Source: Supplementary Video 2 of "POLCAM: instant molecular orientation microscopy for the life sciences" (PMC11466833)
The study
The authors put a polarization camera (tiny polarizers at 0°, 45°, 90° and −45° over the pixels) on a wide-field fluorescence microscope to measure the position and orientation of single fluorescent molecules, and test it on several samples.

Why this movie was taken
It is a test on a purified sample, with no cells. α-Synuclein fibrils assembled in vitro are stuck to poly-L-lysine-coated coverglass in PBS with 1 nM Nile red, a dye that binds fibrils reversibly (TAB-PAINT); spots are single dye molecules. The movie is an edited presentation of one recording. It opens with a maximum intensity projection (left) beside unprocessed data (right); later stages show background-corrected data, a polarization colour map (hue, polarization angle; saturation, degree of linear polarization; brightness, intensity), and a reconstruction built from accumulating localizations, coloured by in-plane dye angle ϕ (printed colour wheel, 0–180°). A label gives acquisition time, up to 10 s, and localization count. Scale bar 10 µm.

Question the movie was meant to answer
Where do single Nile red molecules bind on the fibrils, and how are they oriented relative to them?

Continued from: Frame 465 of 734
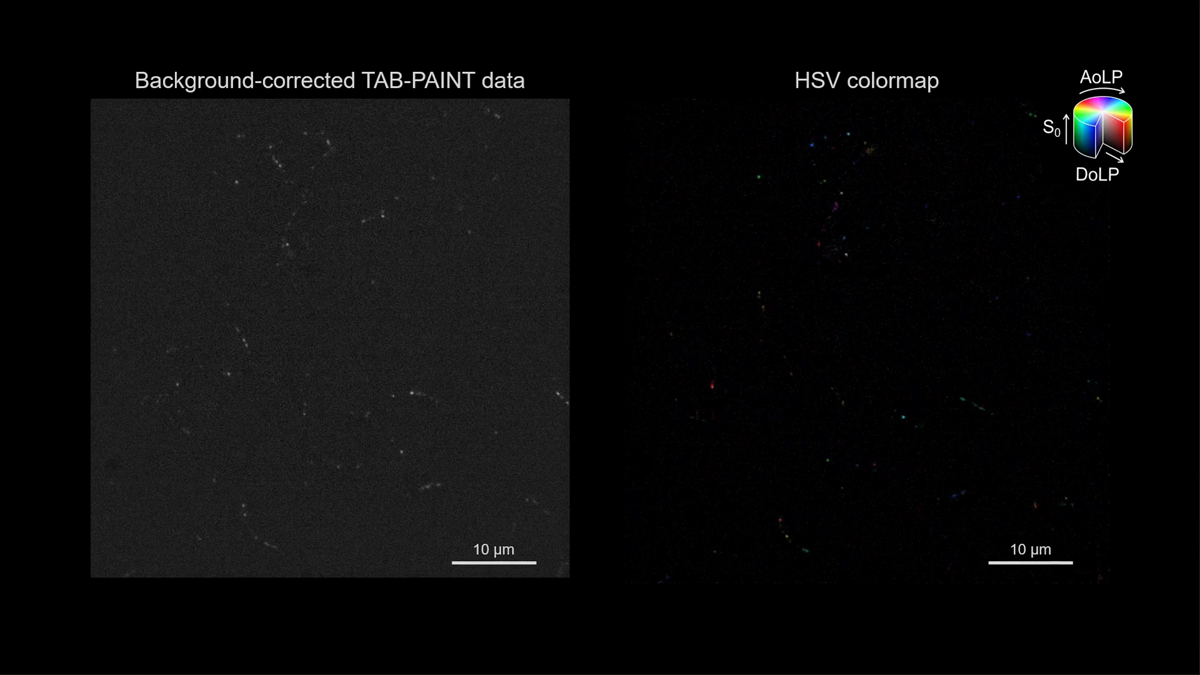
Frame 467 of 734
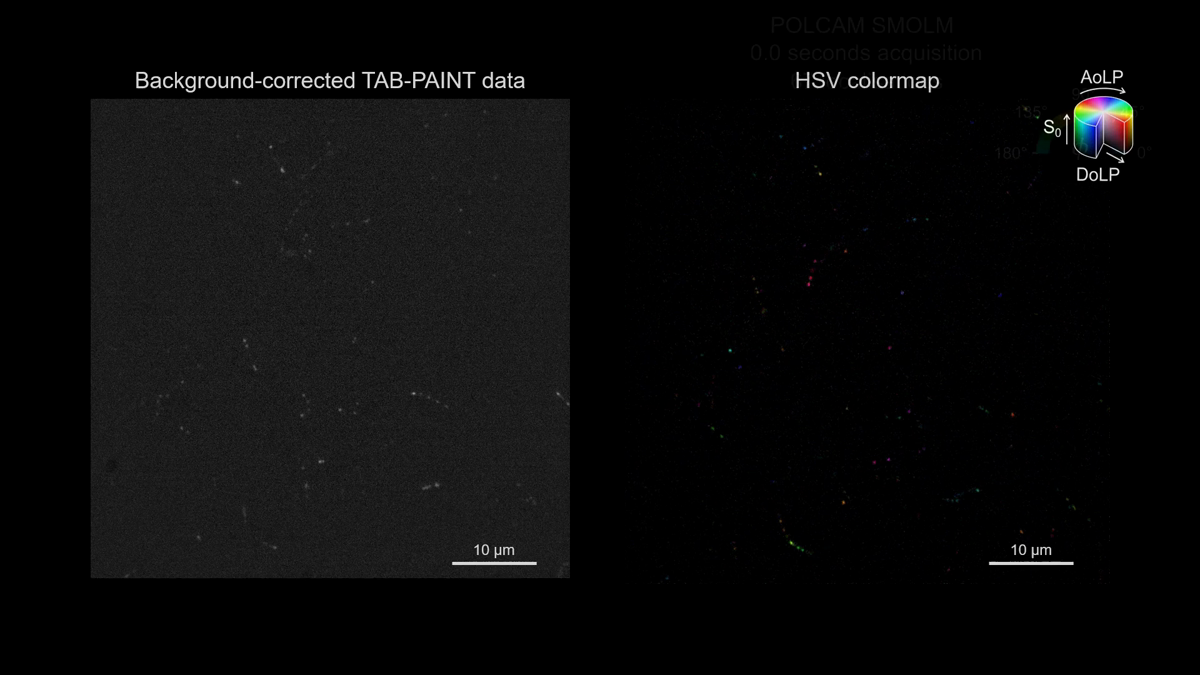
The Nile red pattern changes on nearly every fibril between these two frames, but this is not turnover: the polarization map has jumped back to the image with which it began, and holds there. The dyes that seem to vanish along the middle of the steep fibril, and the tight row that seems to light further down, belong to different moments of the recording, so the change says nothing about how long a dye stays docked.

Comparing the two moments still tests orientation. The row low on the steep fibril has nearly the polarization angle of the lowest site lit there in the later image, so dyes docked at separate times on one straight stretch lie in a similar pose. Dye on the nearly horizontal fibril above keeps a very different angle, as its axis predicts. The site toward the left edge is dark because this is the earlier moment, before it lit, so its darkness is not evidence of unbinding or bleaching.

The localization reconstruction is just fading in, at 0.0 seconds, with a 0–180° key. That key is for ϕ in the reconstruction, not for this polarization map, so the dipole's offset from the fibril axis remains unread.

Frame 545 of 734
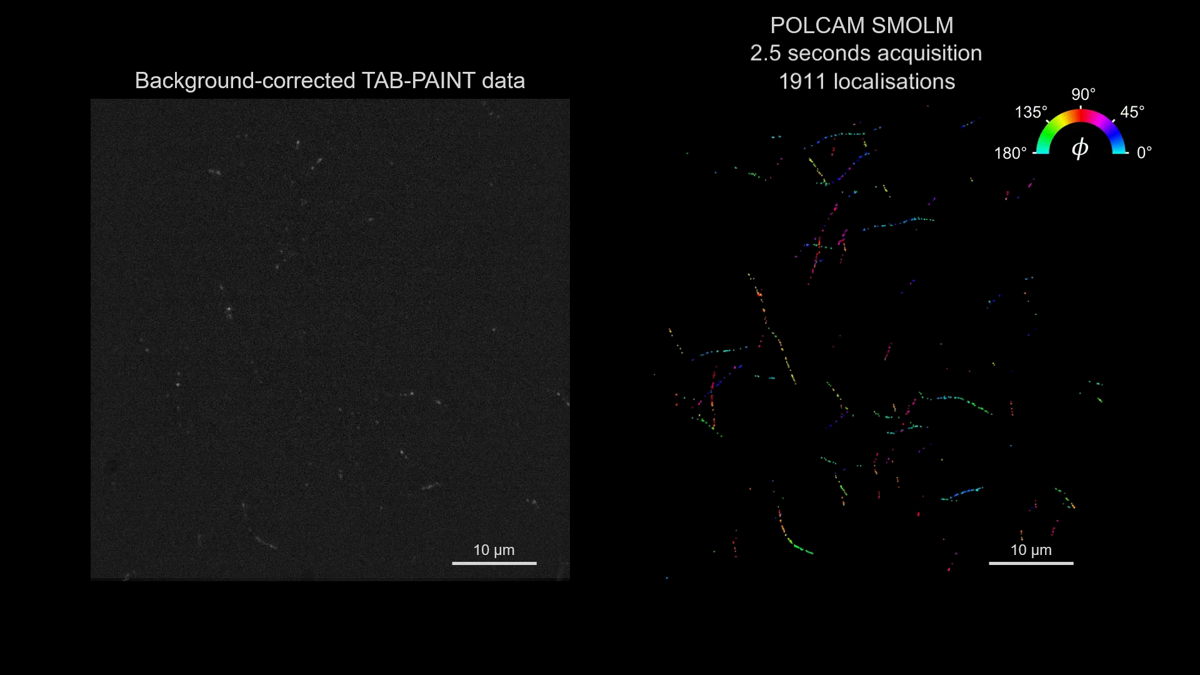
Nile red docks with its dipole roughly parallel to the α-synuclein fibril axis, now that localizations carry ϕ values. On the nearly horizontal fibril in the upper half ϕ lies near 0–20°, on the steep fibril about 70–90°, and on the forked fibril leaning the other way about 105–125°, each close to the local axis. Along the curved fibril near the bottom ϕ shifts with the bend. This fits dye lying lengthwise in surface grooves; thioflavin T likewise aligns along insulin amyloid fibrils (PMC5624930). Some disagreeing dyes fall where a flatter fibril crosses the steep one, so overlap explains part of the mismatch.

Localizations rise almost linearly, from 67 at 0.0 s to 1911 at 2.5 s, filling in dotted filaments. Binding thus stays near steady state without visible dye or site depletion, although one lingering dye can be counted repeatedly.

New localizations appear at the places, and in the order, in which dyes lit in the polarization map, so the map and this reconstruction show the same opening seconds of one acquisition. They are two readings of the same molecules, not independent tests of alignment.

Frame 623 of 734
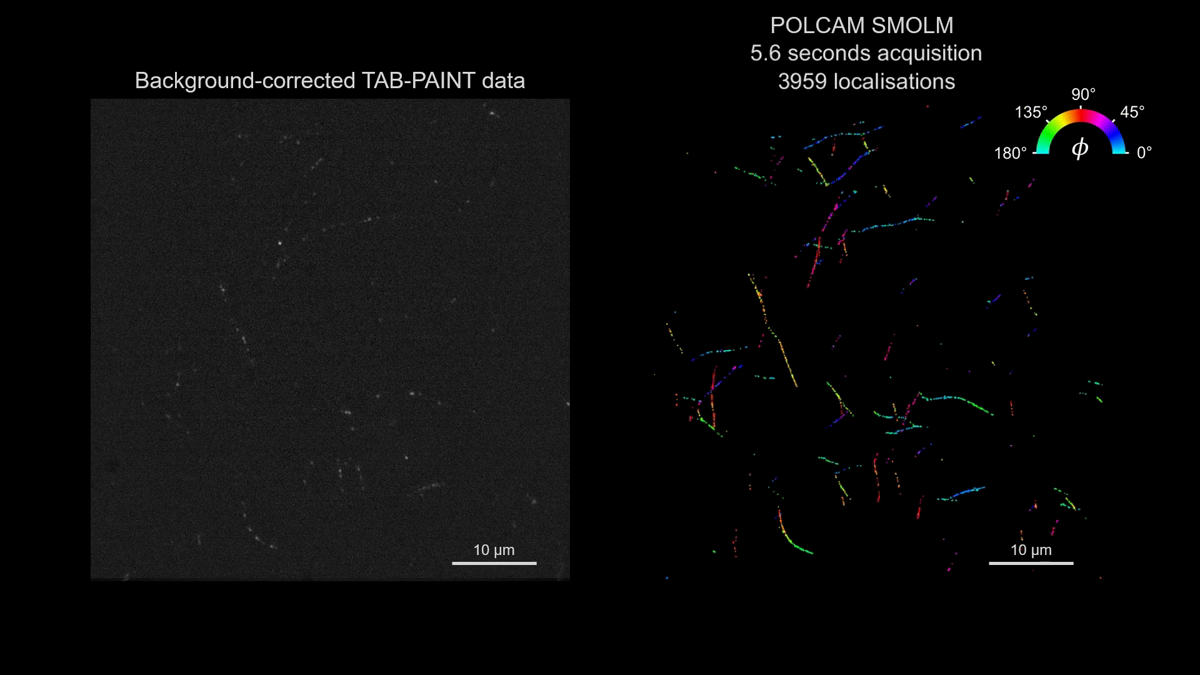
Nile red keeps docking along the same fibrils, and the new molecules mostly fill gaps in filaments already traced rather than revealing many new ones. The nearly horizontal fibril and the lower arm of the forked one go from dotted to almost continuous, so many of the earlier gaps were probably sites not yet sampled, not stretches unable to bind dye.

The added molecules keep ϕ close to the local axis. The forked fibril shows this well: ϕ is about 100–120° on its two steep arms but roughly 135–150° in the short, flatter bend between them. A dipole that follows the axis around such a bend is hard to explain by orientation relative to the glass alone, and fits grooves running along the fibril.

Localizations reach 3959 at 5.6 s. The average rate, about 660 per second, is slightly below the earlier 740, but it varies and picks up again toward the end, so lasting depletion is not evident.

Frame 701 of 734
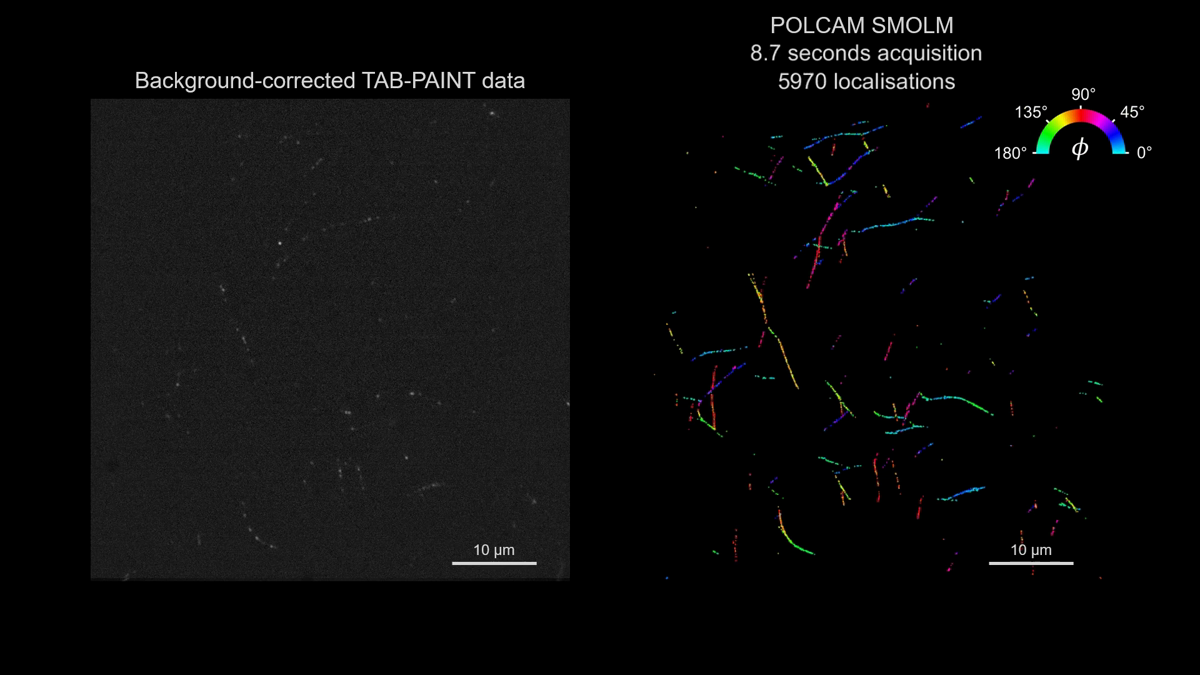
Nile red keeps sampling the same α-synuclein fibrils, and few new filaments appear between 5.6 and 8.7 s: the added dye mostly thickens existing traces. The steep fibril fills in, with ϕ grading from about 60° on its leaning upper part to nearly 90° lower down, while short fibrils near the upper right go from dots to dashes. Near the top, two fibrils meet in a V, and dye keeps about 125° on one arm and 35° on the other right up to the junction. The dipole therefore follows each arm locally, probably because two fibrils touch or overlap there. Off-fibril localizations remain sparse, so nonspecific binding to glass is minor.

The count reaches 5970. Its rate dips to about 570 per second near 7 s, then recovers above 700, arguing against lasting dye or site depletion.

The background-corrected panel repeats its 5.6 s spot pattern despite different spots in between, so that footage probably loops; recurring spots there are not evidence of rebinding.

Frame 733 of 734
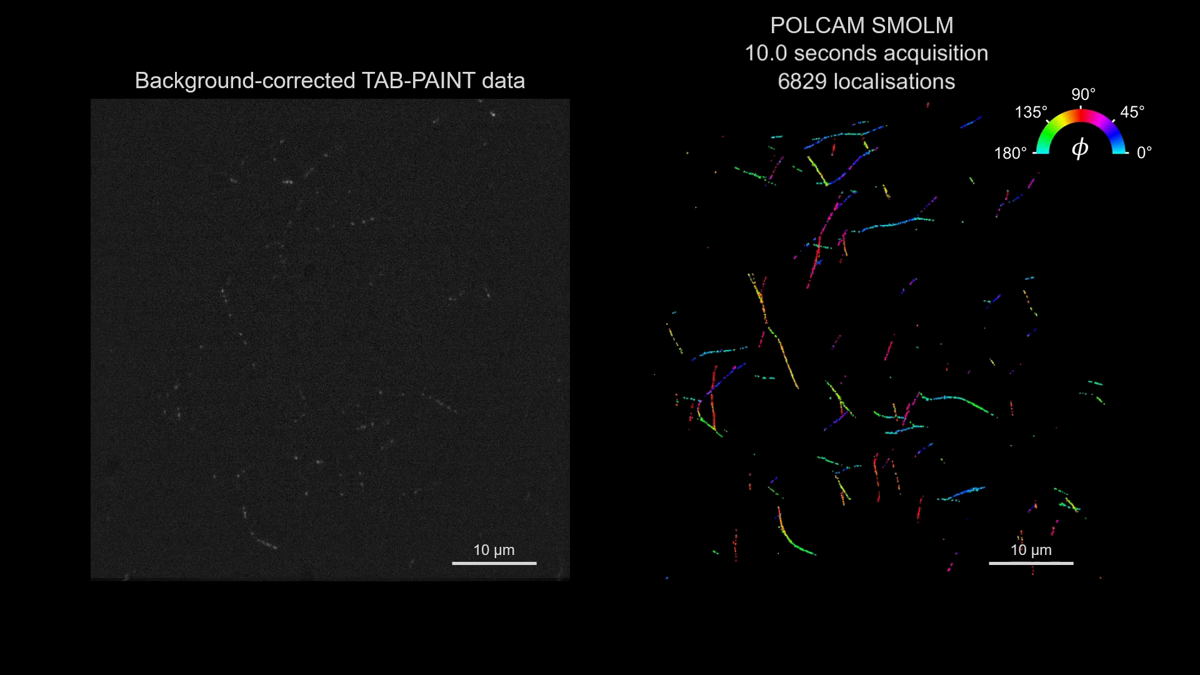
Nile red binding to the α-synuclein fibrils remains near steady state to the end of the recording. Localizations rise from 5970 at 8.7 s to 6829 at 10.0 s, about 660 per second against a whole-run average near 680, so neither the dye supply nor the accessible sites are visibly running out.

The new molecules barely change the map, landing mainly on traced fibrils. At the upper right, one short fibril gains dye just beyond its end and its neighbour gains dots along its line, with ϕ still near the local axis. With no sign of fibril growth, this is probably late sampling of existing sites.

Sites along most of each fibril thus hold Nile red lengthwise, even around bends: the arched fibril grades from about 0° (equivalent to 180°) to roughly 150° as it slopes down. Lengthwise grooves are the likely cause, but the map cannot show them, nor out-of-plane tilt, and repeated localizations mean 6829 is not a count of molecules.

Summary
In vitro α-synuclein fibrils act here as a fixed scaffold on glass, with many sites along their length where Nile red docks, brightens and is lost by leaving or bleaching. Frames 113–209 show sparse lit sites that appear and vanish in place on immobile fibrils, consistent with independent docking from solution. Most later grey-scale footage shows this same short clip again, background-corrected and partly out of order, so recurring spots there are not evidence of rebinding.

From frame 349, docked dye shows polarization angles that differ between fibrils according to their tilt, and from 361 to 465 successive dyes on one fibril return to similar angles. This map runs in order through about the first 4 s of the acquisition; on average just over half of the lit spots are still lit in the next distinct image, about 0.1 s later, so many dyes stay visible only briefly. At frame 467 it jumps back to its start. In the reconstruction, localizations rise from 67 at 0.0 s to 1911 at 2.5 s, 3959 at 5.6 s and 6829 at 10.0 s. That near-steady rate, about 680 per second, gives no sign of dye or sites running out. Late binding mainly fills filaments already traced, and the fibrils neither grow nor move visibly.

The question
Nile red binds along most of each traced fibril, rarely on bare glass, with its in-plane dipole roughly parallel to the local fibril axis. The maximum projection and raw data (frame 113) show where it binds; the polarization map (frames 355–465) shows angle tracking tilt; the reconstruction (frames 545–733) supplies ϕ. By 10.0 s, nearly horizontal fibrils carry ϕ near 0–20°, steep ones near 90°, and ϕ turns with the curved fibrils. On clean, straight stretches of the final map the median difference between ϕ and the traced axis is under 1°, and about 99% of the coloured trace lies within 20°.

The movie answers location and in-plane orientation clearly at the fibril scale. It answers only partly at the molecular scale: out-of-plane tilt and wobble are not measured, the offset is read from a rendered map, and binding grooves are inferred.

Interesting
First, ϕ shifts to about 135–150° in the short bend of the forked fibril, between arms near 100–120°. I am fairly sure of the shift, less of its cause: one fibril may bend, or several may meet or overlap. Correlative AFM or electron microscopy would distinguish these.

Second, a few dyes seem to disagree with their neighbours, but the clearest cases lie on another fibril that crosses or meets the first. On clean, straight stretches neither the final map nor the spots of the polarization map depart from the axis by more than 45°. A common second binding pose is therefore unlikely, though a rare one could be hidden by rendering or noise. Compare offset with photon count and dwell time on isolated straight fibrils.

Third, some short fibrils, as at the upper right, remain dotted at 10.0 s while longer ones are nearly continuous. Sites may be fewer on single fibrils than on bundles, or differ between polymorphs, but chance sampling or uneven illumination could also explain it. Confidence is low. Longer recordings under even illumination, with preparations of known polymorph and AFM thickness, would test this.

